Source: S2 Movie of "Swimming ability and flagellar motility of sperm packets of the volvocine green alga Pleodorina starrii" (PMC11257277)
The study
The authors film and quantify the swimming and flagellar beating of three flagellated forms of a male strain of this green alga: asexual colonies, sperm packets and single dissociated sperm.

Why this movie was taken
It shows the flagella of one asexual colony (male strain P7; such colonies have 32-64 cells, each with two equal-length flagella). Dark-field microscopy, 10x objective, no fluorescent marker: the body of the colony appears as a bright disc and flagella as thin bright lines around it. The colony was rolling near a silicone rubber wall; the frames were registered to the colony, so its own movement is largely removed. The black area at lower right is where the image of the wall was deleted for registration. Single panel. High-speed recording is described at 1,000 fps, and playback is 1/50 of real speed; no clock is printed. Scale bar 20 µm.

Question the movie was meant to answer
How are the flagella arranged around an asexual colony, what is the form of each beat, and how do the movements of neighbouring flagella relate to each other in time?

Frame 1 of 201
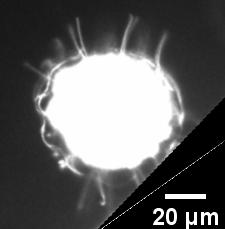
This asexual Pleodorina colony is a sphere of 32–64 biflagellate cells held in a shared extracellular matrix, with each cell sending its two equal flagella out into the water. Inside each flagellum, dynein motors slide the microtubule doublets of the axoneme past one another, and the sliding is converted into travelling bends. In related colonies (Volvox, the rim cells of Gonium), a cell's two flagella beat in roughly the same direction, unlike the opposed breaststroke of Chlamydomonas [PMC7616084]. A straight, extended power stroke pushes water, and a curled recovery stroke brings the flagellum back close to the surface, where drag is lower. In Volvox carteri, somatic cells coordinate without any direct intercellular connection [PMC4528573], so any coordination here probably also arises through the fluid; the movie tests how neighbours are phased.

Scattered light saturates the body, about 60 µm wide, hiding the individual cells, so only flagella near the outline can be followed. On the upper edge several stand out nearly straight, about 15–20 µm long, some as close pairs with a common base, probably the two flagella of one cell. One on the lower edge has a hooked tip. The visible flagella are therefore not all in one phase. Along both flanks bright loops hug the surface; they could be flagella bent in recovery or scalloped edges of the matrix, and only later frames can tell.

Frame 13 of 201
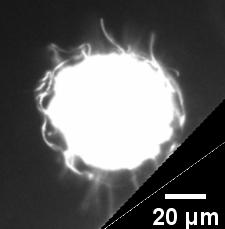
Extended flagella along the upper edge sweep the same way around the colony, but they are at different points in the cycle. At 1,000 fps this interval is about 12 ms if no frames were dropped. The middle flagellum swings nearly straight through upright, then bows as its shaft leans over, as in a power stroke; its neighbour on one side follows, less advanced. On the other side, the close pair tilts together and within about 8 ms bends sharply at the base, passing into recovery while the outer shafts still trail. On the adjoining shoulder one flagellum folds against the surface within a millisecond or two of the pair, while a blurred one rises between them.

The beats are therefore staggered, but not in one steady sequence: the cycle is more advanced from the far neighbour to the pair, then no further advanced at the shoulder. In Volvox carteri a wave of beating runs in the direction of the power stroke [PMC4528573]; here one pass cannot separate a wave from chance phase differences.

The base bend probably reflects dyneins switching activity to the opposite side of the axoneme. The flank loops barely move during this half-beat, so they are not flagella in mid-recovery.

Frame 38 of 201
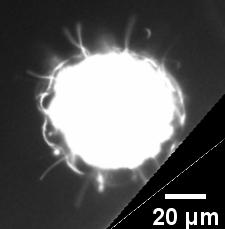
The upper pair completes most of a beat, and its two flagella run at different speeds. The first unfurls from its base, straightens and stands upright; the second lifts its hook clear about 8 ms later, so the two open into a V and then lean the same way. The first regains the posture it had at the start of the movie after about 32 ms, the second only after about 38 ms, so beat rates of roughly 30 and 26 Hz are suggested.

The middle site also carries two flagella. A blurred one straightens about 8 ms behind the pair's first member, while the sharp one seen stroking earlier folds down and is only now showing its hook again, about 12 ms behind. The next flagellum along folds last. Recovery thus reaches these sites one after another against the stroke direction, as a metachronal wave could make it do, but unequal rates would soon break such an order.

On the lower edge, a curled flagellum unrolls until its hooked tip straightens, then swings toward the same flank as the upper flagella. Strokes on opposite edges therefore converge, probably toward the colony's posterior pole, which would add their thrust together.

The loops along the flanks stayed put through this whole cycle, so they may be inactive flagella or matrix edges.

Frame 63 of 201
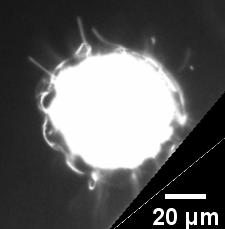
The pair on the upper edge now beats well out of step. One flagellum folds into a hairpin at its base while its partner is still leaning extended; about 17 ms later the first stands nearly straight and the partner has coiled beside it. The first cleared its hook 30 ms after its previous one, while the partner began folding about 14 ms behind it. Assuming both belong to one cell, their lag has grown from about 8 ms, so the cell's two flagella share a stroke direction without holding a fixed phase, as expected if one beats faster.

The first flagellum's recovery is clear: its bend travels from base to tip, leaving a hook that straightens last. This probably reflects dynein activity propagating along the axoneme, and keeps much of the shaft near the surface, reducing reverse drag.

At the middle site the blurred flagellum passes upright near the start, and the sharp one follows about 8 ms later, sweeping from a backward tilt through upright into a bowed lean over about 20 ms. The sharp one reaches upright roughly 19 ms after the pair's first member did, which is also about 11 ms before that member does so again. With a gap this large the order of lead and lag is ambiguous, which weakens the metachronal reading. Lower-edge flagella likewise fold and re-extend at differing times, while the flank loops stay still.

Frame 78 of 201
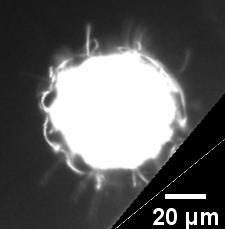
The two flagella of the upper-edge pair are now close to antiphase: while one delivers its power stroke, the other recovers. The extended flagellum leans and bows toward the flank over about 10 ms, fading as it nears the surface and probably tilting out of focus. Meanwhile its coiled partner straightens from the base, loses its tip hook last and stands upright about 17 ms after the first did, and about 41 ms after it last stood so. The first takes about 30 ms, so the gap widens by roughly 10 ms a beat and has now reached about half a cycle. If they share one cell, alternation would smooth that cell's thrust. A small hook beside the upright partner may be the first flagellum in recovery.

The sharp middle flagellum collapses first, and the one on the pair's other side folds about 5 ms later, before or as the pair's leaning member disappears. The order does not run steadily along the edge, further weakening the metachronal reading.

On the lower edge, a hooked flagellum straightens within 5 ms, then sweeps toward the same flank, supporting convergent strokes.

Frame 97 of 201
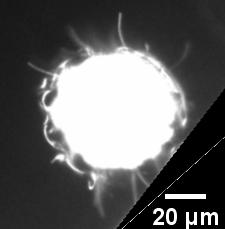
The pair's two flagella keep alternating: as the extended one finishes its power stroke, the other takes over. The leader leans from upright toward the flank, bows and fades within about 16 ms. The small hook beside it rises from the same base, confirming that it was a recovering flagellum. Its shaft extends before its curved tip, and it stands upright about 13 ms after the leader. It last stood upright 30 ms earlier, so it again keeps a 30 ms cycle, about 33 Hz. Because its partner needs about 40 ms, the faster flagellum is gaining on it, and the gap ahead of it is closing.

The sharp middle flagellum unrolls the same way and lifts its hook almost together with the pair's second member, but reaches upright about 4 ms later. Its hook last cleared the surface about 48 ms ago, so it is slower still, near 21 Hz. Neighbours with rates this different cannot keep a fixed order, which argues against a stable metachronal wave and suggests that coupling through the fluid is too weak to pull them together.

A flagellum on the adjoining shoulder also sweeps toward that flank, while one below it folds into recovery. The flank loops remain still.

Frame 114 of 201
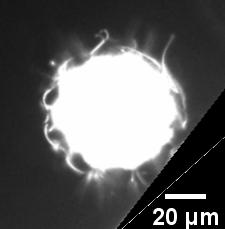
Neighbouring cells here are in opposite halves of the beat: near the shoulder of the upper edge, the pair's site is in recovery while the middle flagellum finishes its power stroke. The middle one leans toward the flank, bows and disappears over about 15 ms. At the pair's base, a tight loop rises over about 14 ms, then opens into a straight shaft with a hooked tip, tilted away from the flank and ready for the next stroke. Local bending probably stays compact until dynein activity reaches the tip.

Two nested arcs appear before one shaft emerges, and no extended partner is seen after the leaning member fades. Both flagella may therefore have recovered together, so the pair's alternation looks transient, unless the partner is out of focus.

On the lower edge, the hooked flagellum straightens in about 6 ms and sweeps toward the same flank in about 8 ms, again supporting convergent strokes. The flank loops still persist while curled flagella beside them move, which favours matrix edges or inactive flagella.

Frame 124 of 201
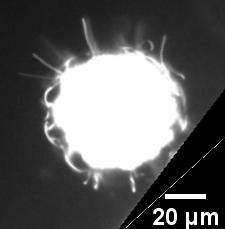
The pair's two flagella now make their power stroke together, supporting joint recovery and showing that their alternation was transient. Their hooked tips straighten within about 5 ms, the second close behind the first. Two nearly parallel shafts then swing through upright toward the flank, covering roughly 60° in 10 ms and bowing slightly as they push against the water. This meeting follows from two steady but unequal rhythms: one flagellum has again taken about 30 ms, and the other about 40 ms for the second cycle running, so three quick beats have fitted the time of about two slow ones since they started some 8 ms apart. No pull toward synchrony is needed to explain it, though while they coincide their images are hard to tell apart.

On the adjoining shoulder, two flagella, probably from one cell, extend nearly together and lean the same way. They begin their stroke at almost the same time as the pair, so these neighbouring sites are briefly near in phase. Farther along, a small curl suggests recovery, while another flagellum swings more slowly toward upright. Lower-edge flagella extend, but the flank loops stay still.

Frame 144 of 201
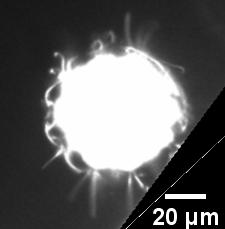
The upper-edge pair begins to part as soon as its shared power stroke ends. Both flagella lean and bow toward the flank together, but one bends at its base about 6 ms into the interval and its shaft rises, while the other lifts its loop roughly 8 ms later as the last blurred trace fades. By the end two hooks stand side by side, the first already rising clear of the surface and the second still coiled low. In-phase beating therefore lasted for one stroke only.

On the adjoining shoulder, the other pair folds into two parallel hairpins within 7–10 ms, and one shaft is already nearly upright with a hooked tip. Its folding coincides within a millisecond or so with that of the upper pair's first member, so two flagella of different cells here keep closer time than two sharing a base.

The small curl farther along becomes a straight shaft within 7 ms, then takes about 10 ms to swing upright, roughly 20 ms behind the upper pair. Phase therefore lags against the stroke direction in this pass, but unequal beat rates would produce such an order only temporarily.

Lower-edge flagella extend at staggered times, one about 6 ms before its neighbour. A straight flagellum emerges between the unmoving flank loops, so that region still has beating flagella.

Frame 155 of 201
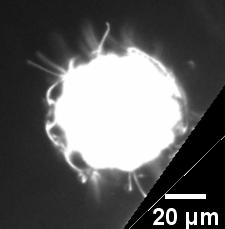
The upper-edge pair enters its next power stroke about 8 ms apart, one cycle after starting together. The first hook straightens within about 4 ms and its blurred shaft leans toward the flank, while the other stays coiled low, then lifts its shaft and reaches a near-straight, hook-tipped posture as the leader is already well over. Their last cycles took about 30 and 38 ms, much as before, so passing through synchrony did not lock them. The gap is what two unequal oscillators would build up in one beat, rather than a fault at one step of the beat, though the leader's blur leaves some doubt that both belong to one cell.

The adjoining shoulder pair, by contrast, straightens within about 3 ms of each other and leans through roughly 25° in 7 ms, keeping nearly parallel. Phase holding thus differs between sites, arguing against colony-wide timing.

On the lower flank, two extended flagella fold into compact curls within about 7 ms, entering recovery as the shoulder pair pushes. One is the flagellum between the motionless flank loops, so that region retains beating flagella.

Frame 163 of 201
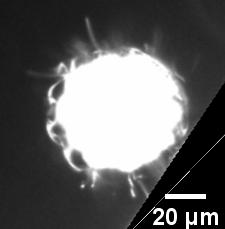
The shoulder pair now parts as its power stroke gives way to recovery. Its flagella were leaning nearly parallel, but the one that had straightened first bends sharply close to its base about 3–5 ms in and rises into a compact hairpin within another 3 ms, while its partner stays extended, leaning lower and fading. A lead of about 3 ms at the start of the stroke has become at least 5 ms, so this looks like a faster flagellum pulling ahead, as in the upper pair. Dynein activity has probably switched first at the base of the faster one.

The upper pair keeps its lag. Its trailing member loses the tip hook in about 2 ms, then swings through upright, covering roughly 40° in 8 ms and bowing as drag holds back the distal shaft. The leader's blurred trace sinks toward the surface meanwhile, ending its stroke.

On the lower edge, one short shaft lengthens into a wavy, unrolling form beside an extended neighbour, and farther along a blurred extended flagellum gives way to a small curl. Neighbours there remain staggered, and the flank loops nearest the shoulder pair stay still.

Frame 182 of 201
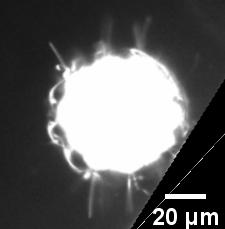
The shoulder pair's gap carries through recovery into the next stroke: one flagellum pushes again while its partner is still curled. The leader's hairpin unfolds over about 10 ms into an upright shaft with a hooked tip, about 31 ms after its last one, then straightens within 3 ms and leans toward the flank. The partner folds into a curl only around 6 ms into the interval and has still not unrolled at the end, so the lag is now at least 9 ms. If both belong to one cell, any basal coupling is too weak to restore synchrony within a cycle.

In the upper pair, the trailing member bows and fades within 10 ms. A blurred shaft then rises beside its base, lifting its hook 30 ms after the leader's last, just when the leader is due, though a deeper cell is possible. Farther along, two flagella open into a V, the second straightening several milliseconds later.

On the lower edge, two flagella near one base extend roughly 10 ms apart. Staggered timing within apparent pairs is thus widespread. A flagellum on the wall-side flank also unfurls, while the opposite flank's loops stay still.

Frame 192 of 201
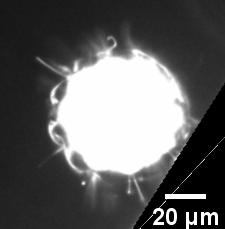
The shoulder pair's lagging flagellum now joins its partner's power stroke late, so the two overlap without regaining phase. Its curl unrolls in about 5 ms and it stands extended roughly 7–9 ms behind the leader, which has already faded out of focus. A sharp shaft then leans further toward the flank, while a short bright segment appears at the base, probably the leader folding into recovery, though the overlapping shafts make identities uncertain.

In the upper pair, a tight loop rises and opens over about 8 ms into a hook on a short stalk, while a blurred shaft beside it sweeps toward the flank. One flagellum therefore recovers as the other pushes. Farther along, by contrast, the V closes within about 3 ms and its members lean together, so closer phasing can also arise within a beat.

Lower-edge flagella stay staggered. A thin flagellum extends between the motionless flank loops, confirming again that this region beats.

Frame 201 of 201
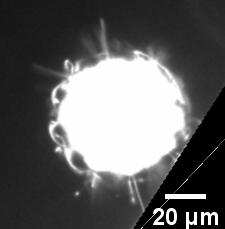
The colony ends the movie with its flagella still in mixed phases: the shoulder pair remains split between power and recovery strokes. Its late member leans about 15–20° further toward the flank over 9 ms, fading, while the bright segment at its base rises and opens into a compact loop, supporting my reading that the leader had begun recovery.

In the upper pair, the hook straightens within about 5 ms, then swings through upright as the next power stroke begins. This flagellum again took about 40 ms, and it starts about 19 ms behind its faster partner, the same gap as some 120 ms earlier. On the lower flank, the thin flagellum between the loops folds into a curl within 3–5 ms, about 51 ms after its last folding; on the lower edge, a short, wavy shaft lengthens beside its extended neighbour, about 36 ms after it last unrolled. The flank loops again stay in place.

Across these passes, neighbours share a stroke direction, but each flagellum keeps its own rate, so their phases drift through synchrony and alternation. Near-autonomous axonemal oscillators, coupled too weakly through fluid or cell base to lock, would explain this; staggered strokes probably smooth the colony's total thrust, though this registered movie cannot measure it.

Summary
The asexual colony moves using flagella anchored in separate cells of a shared matrix. In each flagellum, axonemal dyneins drive a nearly straight power stroke and a curled recovery whose bend travels from base to tip. Over about 200 ms (assuming 1,000 fps), flagella that could be followed repeated this cycle at different rates, from about 30 ms (33 Hz) on the upper edge to about 51 ms (20 Hz) for one on the lower flank.

Strokes on opposite edges leaned toward the same flank, probably the posterior side. In the pair followed on the upper edge, one flagellum beat every 30 ms and the other every 38–41 ms. Their phase therefore drifted: about 8 ms apart near frame 30, near antiphase by frames 63–97, together at frames 114–124, 8 ms apart by 145–153 and 19 ms apart at the end. An apparent lower-edge pair did the same (about 34 and 43 ms), and the shoulder pair separated after frame 155.

Nearly independent oscillators, coupled too weakly to lock, explain this best. Two deeper cells sharing a line of sight could mimic a pair, rolling carries the bases along the outline, and two flagella cannot be told apart while they coincide.

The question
The movie answers most of it. Arrangement: flagella project radially around much of the outline, some in close pairs, probably one cell's two flagella (frames 1, 124, 201), but the saturated body hides cells and facing flagella. Beat form is clear: a nearly straight stroke that bows late, sharp basal folding, then unrolling with a hooked tip (frames 63, 114–124, 155–163). Timing: flagella on each visible edge share a stroke direction but neither phase nor frequency. Apparent pairs pass through alternation (frames 78–97), synchrony (frame 124) and lag (frames 144–201) as faster members overtake slower ones. Neighbours sometimes align for a stroke, but no stable metachronal wave appears, unlike Volvox carteri, where waves run with the power stroke [PMC4528573]. Four to six cycles are too few to exclude weak coupling.

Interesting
1. In two apparent pairs one flagellum beats about 1.3 times as fast as the other. Chlamydomonas has a similar mismatch, with the intrinsic rate of the trans flagellum 30–40% above that of the cis in reactivated cells [PMC3973360], whereas a Volvox somatic cell's two flagella beat in perfect synchrony [PMC4113993]. In the same study's film of a single sperm, the two flagella also differ (about 49 and 38 Hz at the same assumed frame rate), so unequal rates within one cell are possible in this alga. Confidence is moderate because pairing in the colony is inferred. Tracking held colonies over hundreds of cycles with eyespots and basal bodies marked would test whether the faster one is always trans.

2. Arcs on the flank toward which strokes converge stay in place through each beat while flagella between them beat (frames 63, 163, 192–201); they change shape only slowly over the whole movie, as would be expected if the colony turns. They may be scalloped matrix boundaries or inactive flagella. Their stillness within a beat is clear; their identity is not. Acetylated-tubulin staining with a matrix label would separate these.

3. The slowest flagellum seen lies between those arcs, folding near frames 47, 96, 148 and 199. Beat rate might fall toward the presumed posterior, or this cell may simply be slow. Confidence is low: it is one faint flagellum over three cycles. Mapping beat rate against position in many colonies, away from the wall, would test it.

